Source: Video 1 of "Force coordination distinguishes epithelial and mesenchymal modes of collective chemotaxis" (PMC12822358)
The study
The authors dissect cephalic neural crest, an embryonic migratory cell population, from Xenopus laevis (frog) embryos, culture it as small clusters (explants), and study how cell-cell adhesion relates to the way the clusters move, with and without a chemical attractant.

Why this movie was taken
It is part of the basic description of explants taken at different developmental ages, before any manipulation of adhesion. Three panels side by side, labelled St13, St15 and St17 (embryonic stages 13, 15 and 17 at dissection, left to right), each show one explant plated on a fibronectin-coated dish, with no attractant described for this assay. Images are greyscale and appear to be transmitted light; no fluorescent marker is visible. The printed clock runs from 00:00 to 06:10, read as hours:minutes; 38 frames, so about 10 min apart. Scale bar 100 µm (printed in the left panel).

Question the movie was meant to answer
How do the cells of each explant behave and arrange themselves over about 6 h on fibronectin, and does this depend on the stage at dissection?

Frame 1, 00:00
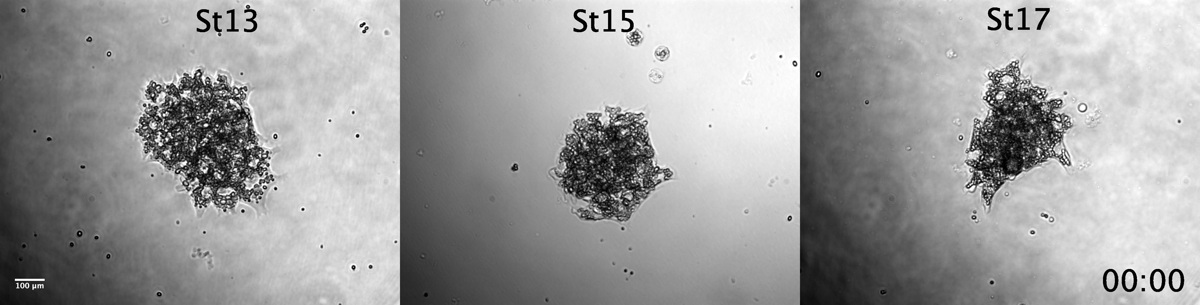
Each explant is a piece of *Xenopus* cephalic neural crest, a mesenchyme-forming population that leaves the neural folds in the embryo, here isolated on fibronectin. From other work, these cells grip fibronectin through integrins, mainly α5β1, and hold one another through cadherins. As they mature, E-cadherin gives way to N-cadherin, and contact inhibition of locomotion makes colliding cells retract and repolarise outward, while secreted C3a draws strays back. Without an imposed attractant, the balance between traction at the free edge and adhesion between neighbours should decide whether a cluster stays packed, spreads as a sheet or scatters. Comparing stages 13, 15 and 17 asks whether that balance shifts with age.

At 00:00 all three explants are cohesive clusters, a few hundred micrometres across, with dark centres where yolk-filled cells are probably piled several layers deep. Stage 13 and 15 cells form compact masses with mostly rounded cells at the margin, though some already extend thin, pale protrusions. The stage 17 cluster is more angular: edge cells stretch into pointed corners with flat lamellae, and the margin bows inward between them, suggesting adhesion and tension across connected cells. With one explant per stage and unknown time since plating, dissection shape could also explain this difference.

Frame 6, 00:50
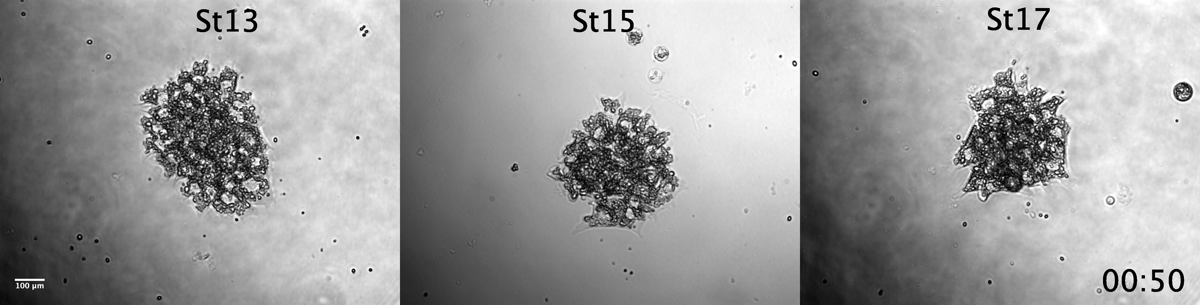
All three clusters stay joined as they spread over the fibronectin, and no cell has left. Stage 15 cells spread most evenly, widening their cluster by about 50 µm and covering roughly a fifth more area. Stage 13 cells mainly reshape theirs, which lengthens by about 50 µm but gains only about 5% in area. In both, the centres lighten as more cells show clear patches among the yolk granules. Cells are probably coming down from the pile into a thinner layer, drawn by traction at the edge, though flattening in place would look similar.

Stage 17 changes shape most. Its edge cells push thin lamellae into the inward-bowed margin, filling it by 00:50. Protrusion there is not steady: the cell at the top tip stretches out, rounds up around 00:20, extends again by 00:40 and then shortens, still attached. Such cycles fit unstable adhesions, with actin-driven extension alternating with contraction. The filling of the bay weakens my earlier reading of lasting tension along that margin; dissection shape or incomplete spreading is likelier. No stage-dependent scattering has appeared.

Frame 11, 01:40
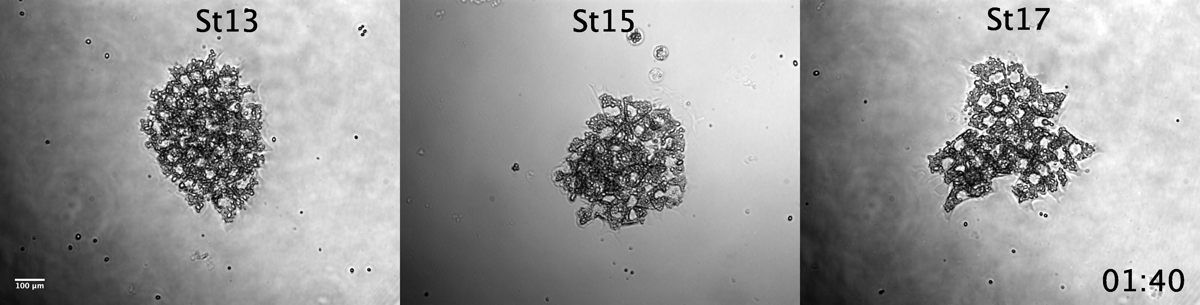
The stage 17 explant is now dispersing more than the younger ones: its edge cells pull outward in different directions and draw the cluster into three lobes, widening it from roughly 400 to 590 µm and covering about 40% more area. Its pile thins as this happens, and individual cells with clear centres, probably nuclear regions free of yolk, become distinct. Bays deepen gradually between lobes on the flanks, but the lower margin stays nearly straight until 01:30 and then opens within 10 min. That abruptness suggests contacts spanning the edge gave way under opposing traction, although retraction of cells there could look the same. Every lobe is still joined, so this is loosening rather than scattering.

Stage 15 cells thin as they cover about 15% more area, staying one compact cluster that is denser on one side. Stage 13 cells form an evenly packed sheet with almost no gain in area. The tail they extend around 01:10–01:30 is partly drawn back by 01:40, consistent with cohesion restraining edge traction. The gain in area therefore rises from stage 13 to 15 to 17 over this interval. A stage-dependent difference is now plausible, but with one explant each.

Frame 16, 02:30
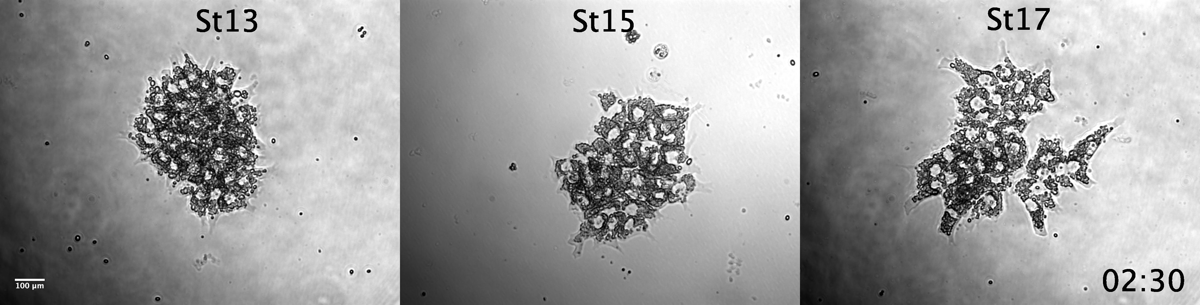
The stage 17 explant now breaks contact between whole groups of cells. The bay in its lower margin partly fills by 02:00, then deepens into a cleft by 02:10, leaving the lobe on that flank attached by a bridge. At 02:20 the bay's edge is drawn straight toward this bridge, and by 02:30 a gap separates a small group, whose outermost cell stretches away from the parent cluster. This supports my reading of contacts failing under opposing traction, though fine strands could persist unseen. Contact inhibition may contribute by polarising cells outward.

Cells within the departing group stay joined, so adhesion is weakened rather than lost. It is also reversible: a cleft across the upper lobe opens around 02:00 and largely closes by 02:30, probably as protruding cells re-form cadherin contacts.

Stage 15 cells extend the cluster modestly, with pointed edge cells, but remain continuous. Stage 13 cells radiate short protrusions yet gain little area and round up the cluster, suggesting that cohesion still outweighs edge traction.

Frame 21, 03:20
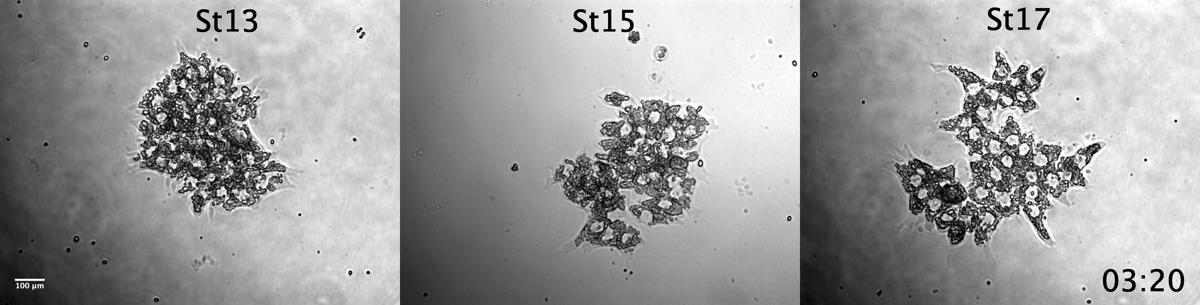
The stage 17 cells keep breaking and remaking contacts, so the cluster rearranges without yet scattering. The group I called departing rejoins the parent by 02:40, making that separation temporary. A gap then opens under the upper lobe by 02:50, narrows until 03:10 as cells below it extend into the space, and widens again by 03:20; a few cells along one flank hold the lobe throughout. On the opposite side of the cluster's body, a deep bay opens within 10 min, between 03:00 and 03:10, leaving the denser lobe joined only along its lower side. Such fast, reversible failures fit weak, renewable cadherin contacts under competing traction, with contact inhibition or C3a-driven attraction possible but untested here.

Stage 15 cells now loosen too: by 03:20 clefts partly isolate a lower group and a denser side lobe, while one cell at the upper edge looks almost free. Stage 13 cells push out a broad lobe on one lower flank but stay continuous. Loosening thus follows stage order so far, with one explant each.

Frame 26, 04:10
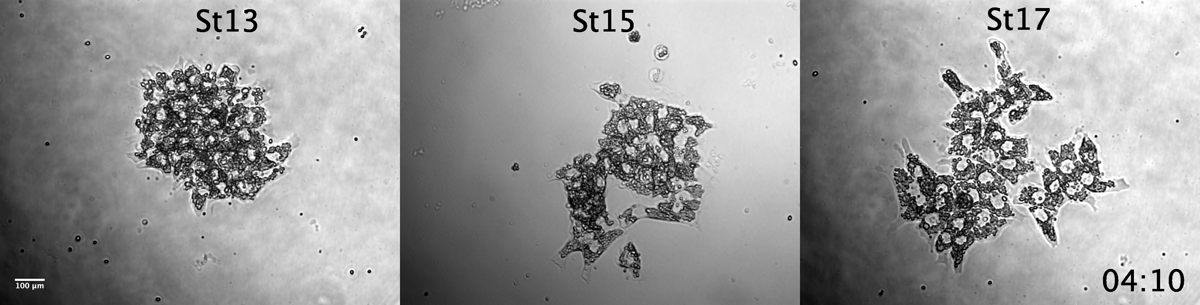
The stage 17 explant now splits off a group of about eight cells that stays apart to 04:10. A cleft rises from the lower edge at 03:30, and by 03:40 it cuts almost through to the opposite side; a clear gap follows by 03:50. The departing cells also loosen among themselves: the two nearest the parent part from the rest by 04:00 and touch them again by 04:10. Contacts inside the group therefore fail too, but are remade there within minutes, while those at its boundary are not. Meanwhile the main body re-forms contacts: the denser lobe closes most of its bay from 03:30, and the upper lobe packs closer by 03:50. Local traction and contact turnover, rather than uniform loss of cadherin adhesion, would explain both. The group lingers within tens of micrometres, so strong repulsion is not evident.

Stage 15 releases a single cell: it stretches from the lower lobe at 03:50 and is separate by 04:00, while neighbouring cells elongate around a widening bay. Stage 13 cells keep protruding at the margin but remain one compact cluster, supporting the stage order, still with one explant each.

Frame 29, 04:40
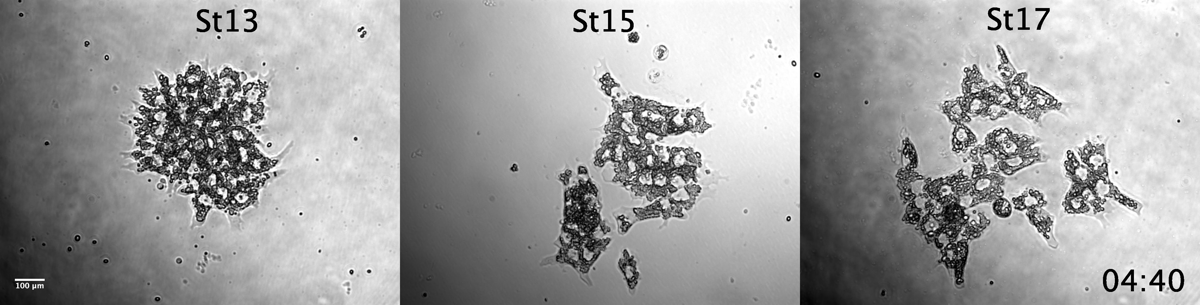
The stage 17 explant is fragmenting into smaller groups as contacts fail at several sites. Its upper lobe packs back against the main body by 04:20, yet by 04:40 a gap tens of micrometres wide leaves it joined through one cell at most. The departed group also divides between 04:30 and 04:40: the same two cells that parted briefly before now remain near the parent while the rest lie farther out, so contact fails again at the group's weakest place. Opening within 10 min fits weak cadherin contacts giving way under opposing traction, perhaps aided by contact inhibition. One marginal cell rounds up by 04:30, possibly for mitosis, though loss of substrate grip could look alike.

Stage 15 now sheds its denser side lobe as a cohesive group: the bridge holds at 04:30 and is gone by 04:40, while a cleft in the main body opens and persists. Stage 13 edge cells protrude radially, but the cluster stays whole. The stage order holds, one explant each.

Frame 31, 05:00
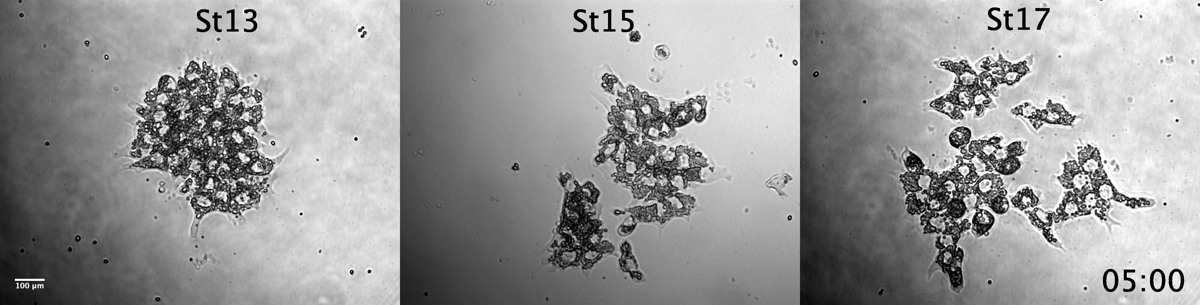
The stage 17 explant completes another split as several of its cells round up. The upper lobe is clear of the main body by 04:50, and its former link cell has rounded and stays with the parent. A small elongated piece, probably two cells, leaves the lobe in the same 10 min. Rounding would weaken both grip and contacts, so it may have helped release the lobe, though traction could have broken the link first. About half a dozen cells are round by 05:00, though one of them is probably the dark round cell that has sat on the pile from early on without spreading. Mitosis is plausible, but no daughters are visible, so detachment or stress remains possible. Meanwhile the nearby pair reaches back to the outlying group, so fragments can still rejoin.

Stage 15 keeps its shed lobe separate. The arm above the cleft shortens while cells below hold a broad lamella outward, and the cleft narrows near its base. At the lower edge, the cell released by 04:00 comes back close to the shed lobe, which reaches toward it with a thin process by 05:00.

Stage 13 stays whole, protruding locally.

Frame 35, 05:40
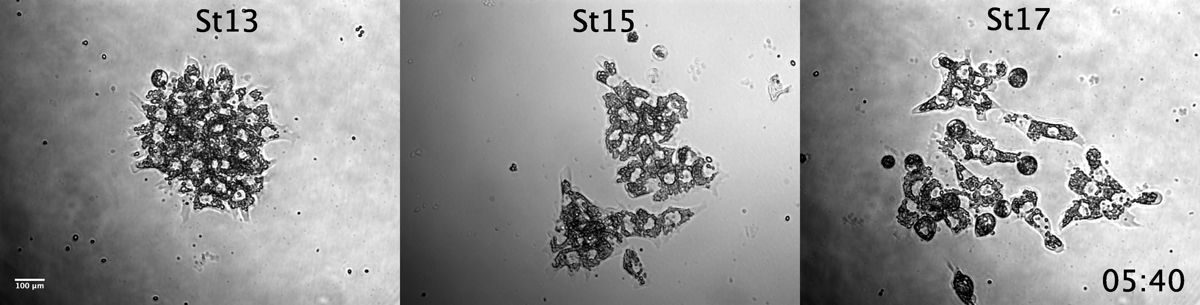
The stage 15 explant now trades cells between its fragments. The cell released by 04:00 touches the shed lobe by 05:10, lies joined to it at 05:20 and is free again by 05:30. A short chain along the lower edge of the main body loses contact by 05:20, while its rear cells extend thin lamellae toward the same lobe; by 05:30 it has joined, and it is packed against the lobe by 05:40. Failed contacts evidently do not prevent new ones, probably cadherin-based, and contact repulsion does not prevail at every meeting. The upper arm also packs back into the main body.

Stage 17 cells fragment further: the trailing lower pair breaks off between 05:10 and 05:20 and moves away, a deep gap opens within the main body by 05:20, leaving its halves joined along the lower side, and an upper piece pulls clear between 05:30 and 05:40. Several cells stay round for the whole 40 min without visible daughters, one of them since 04:30, which makes mitosis less likely and poor adhesion or stress likelier. One round cell drifts in from outside, too fast for crawling.

Stage 13 cells withdraw their long lower tail and stay cohesive, although one marginal cell rounds up, so rounding alone need not break up a cluster.

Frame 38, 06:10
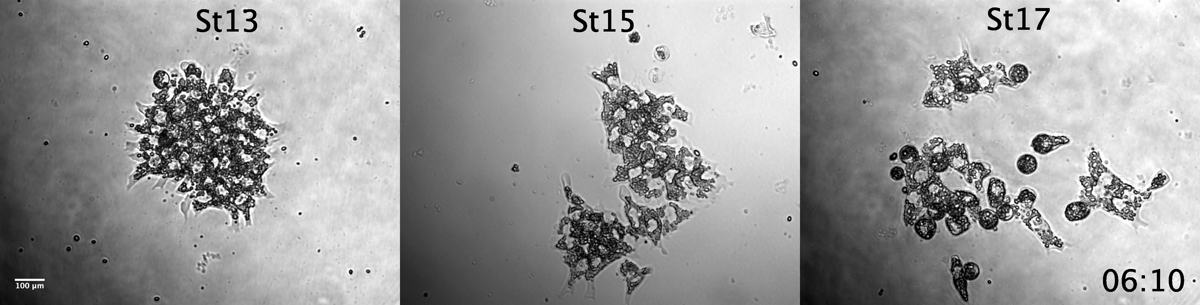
The stage 17 explant ends as scattered groups and single cells, though some contacts are still being remade. Its main body divides between 05:40 and 05:50: the cells on the side facing the outlying group contract to compact shapes and lose their links to the rest, so here rounding and separation coincide. The upper piece that pulled clear by 05:40 draws in its arm by 05:50, leaving a lone round cell behind, and packs against the main body by 06:10. Meanwhile the elongated cell nearby collapses into a compact body with a tail between 05:50 and 06:00, and a cell of the outlying group rounds up too. Loss of fibronectin grip under actomyosin contraction would explain this; no daughters appear, so stress is a likelier cause than division. Fragmentation began before widespread rounding, so rounding cannot explain it all.

Stage 15 keeps two main fragments. The transferred chain shortens, its link to the shed lobe thins, and it nearly touches the main body again.

Stage 13 cells extend and withdraw long protrusions within 10–20 min, yet stay one cluster. Dispersal therefore follows stage order, consistent with weakening cohesion, but with one explant each and no adhesion measured.

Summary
Neural crest cells grip fibronectin (from other work, through integrins) while holding neighbours through cadherins, so an explant's shape reflects edge traction pulling against cohesion. All three explants began as joined, multilayered clusters and thinned over the first 100 min, probably as piled cells reached the substrate. Area rose by less than a tenth at stage 13, but by about a third to a half at stage 15 and a half or more at stage 17.

Stage 13 cells packed into an even sheet by 01:40 and kept extending and withdrawing marginal protrusions, but stayed one cluster to 06:10. Stage 15 cells opened clefts by 03:20, released a single cell by 04:00 and shed a cohesive group by 04:40. The single cell rejoined that group briefly around 05:10–05:20, and a chain of cells joined it by 05:30.

Stage 17 cells pulled their cluster into three lobes by 01:40, then repeatedly broke and remade contacts. A group separated by 03:50, the upper lobe by 04:50, and the main body divided by 05:50, leaving scattered groups and single cells, many rounded. Contacts that fail locally under traction and can re-form would explain this better than uniform loss of adhesion.

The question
Over 6 h, stage 13 cells remain a cohesive cluster, stage 15 cells partly divide into groups, and stage 17 cells disperse most, into small groups and single cells. Behaviour therefore follows stage at dissection. The frames at 01:40, 04:10, 05:00 and 06:10 show this best.

The movie answers partly: the behaviours are clear, but it holds one explant per stage. Starting size and shape also differ, with stage 13 the largest, and late rounding at stage 17 raises concern about cell health, although fragmentation began earlier. Another movie of the same study repeats the contrast with smaller explants: stage 13 stays together, stage 17 breaks up over 6 h without widespread rounding, and stage 17 cells given extra E-cadherin stay together. That supports a stage effect and a role for E-cadherin. Weakening cohesion fits, but neither adhesion nor traction was measured here. In other work, E-cadherin also suppressed contact inhibition and lowered traction at the free edge, while extra N-cadherin did not limit dispersal (PMC4552721), so a change in where cells pull may matter as much as how firmly they hold.

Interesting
1. Stage 15 and 17 cells often separate as joined groups, and fragments sometimes reconnect. Contact strength may vary within a cluster, or traction may concentrate at narrow bridges. The behaviour is clear, the cause uncertain. Imaging tagged N-cadherin with traction force microscopy could show whether junctions thin before they break.

2. Stage 13 marginal cells protrude actively throughout without leaving. Protrusion alone may therefore be insufficient for dispersal, with cohesion or weak net traction holding cells back. I am fairly confident of the observation, less of the cause. Partial E-cadherin blockade and traction measurements, in size-matched explants, would separate these.

3. Stage 17 cells round up from 04:30, with about half a dozen round by 05:00, and the first stays round to 06:10 without visible daughters. Weakened fibronectin grip, stress or death seems likelier than mitosis, but confidence is low. Dispersal without widespread rounding in the other movie suggests a culture effect rather than a feature of the stage. Phospho-histone H3, caspase and integrin-adhesion markers, with repeat cultures, could distinguish these.

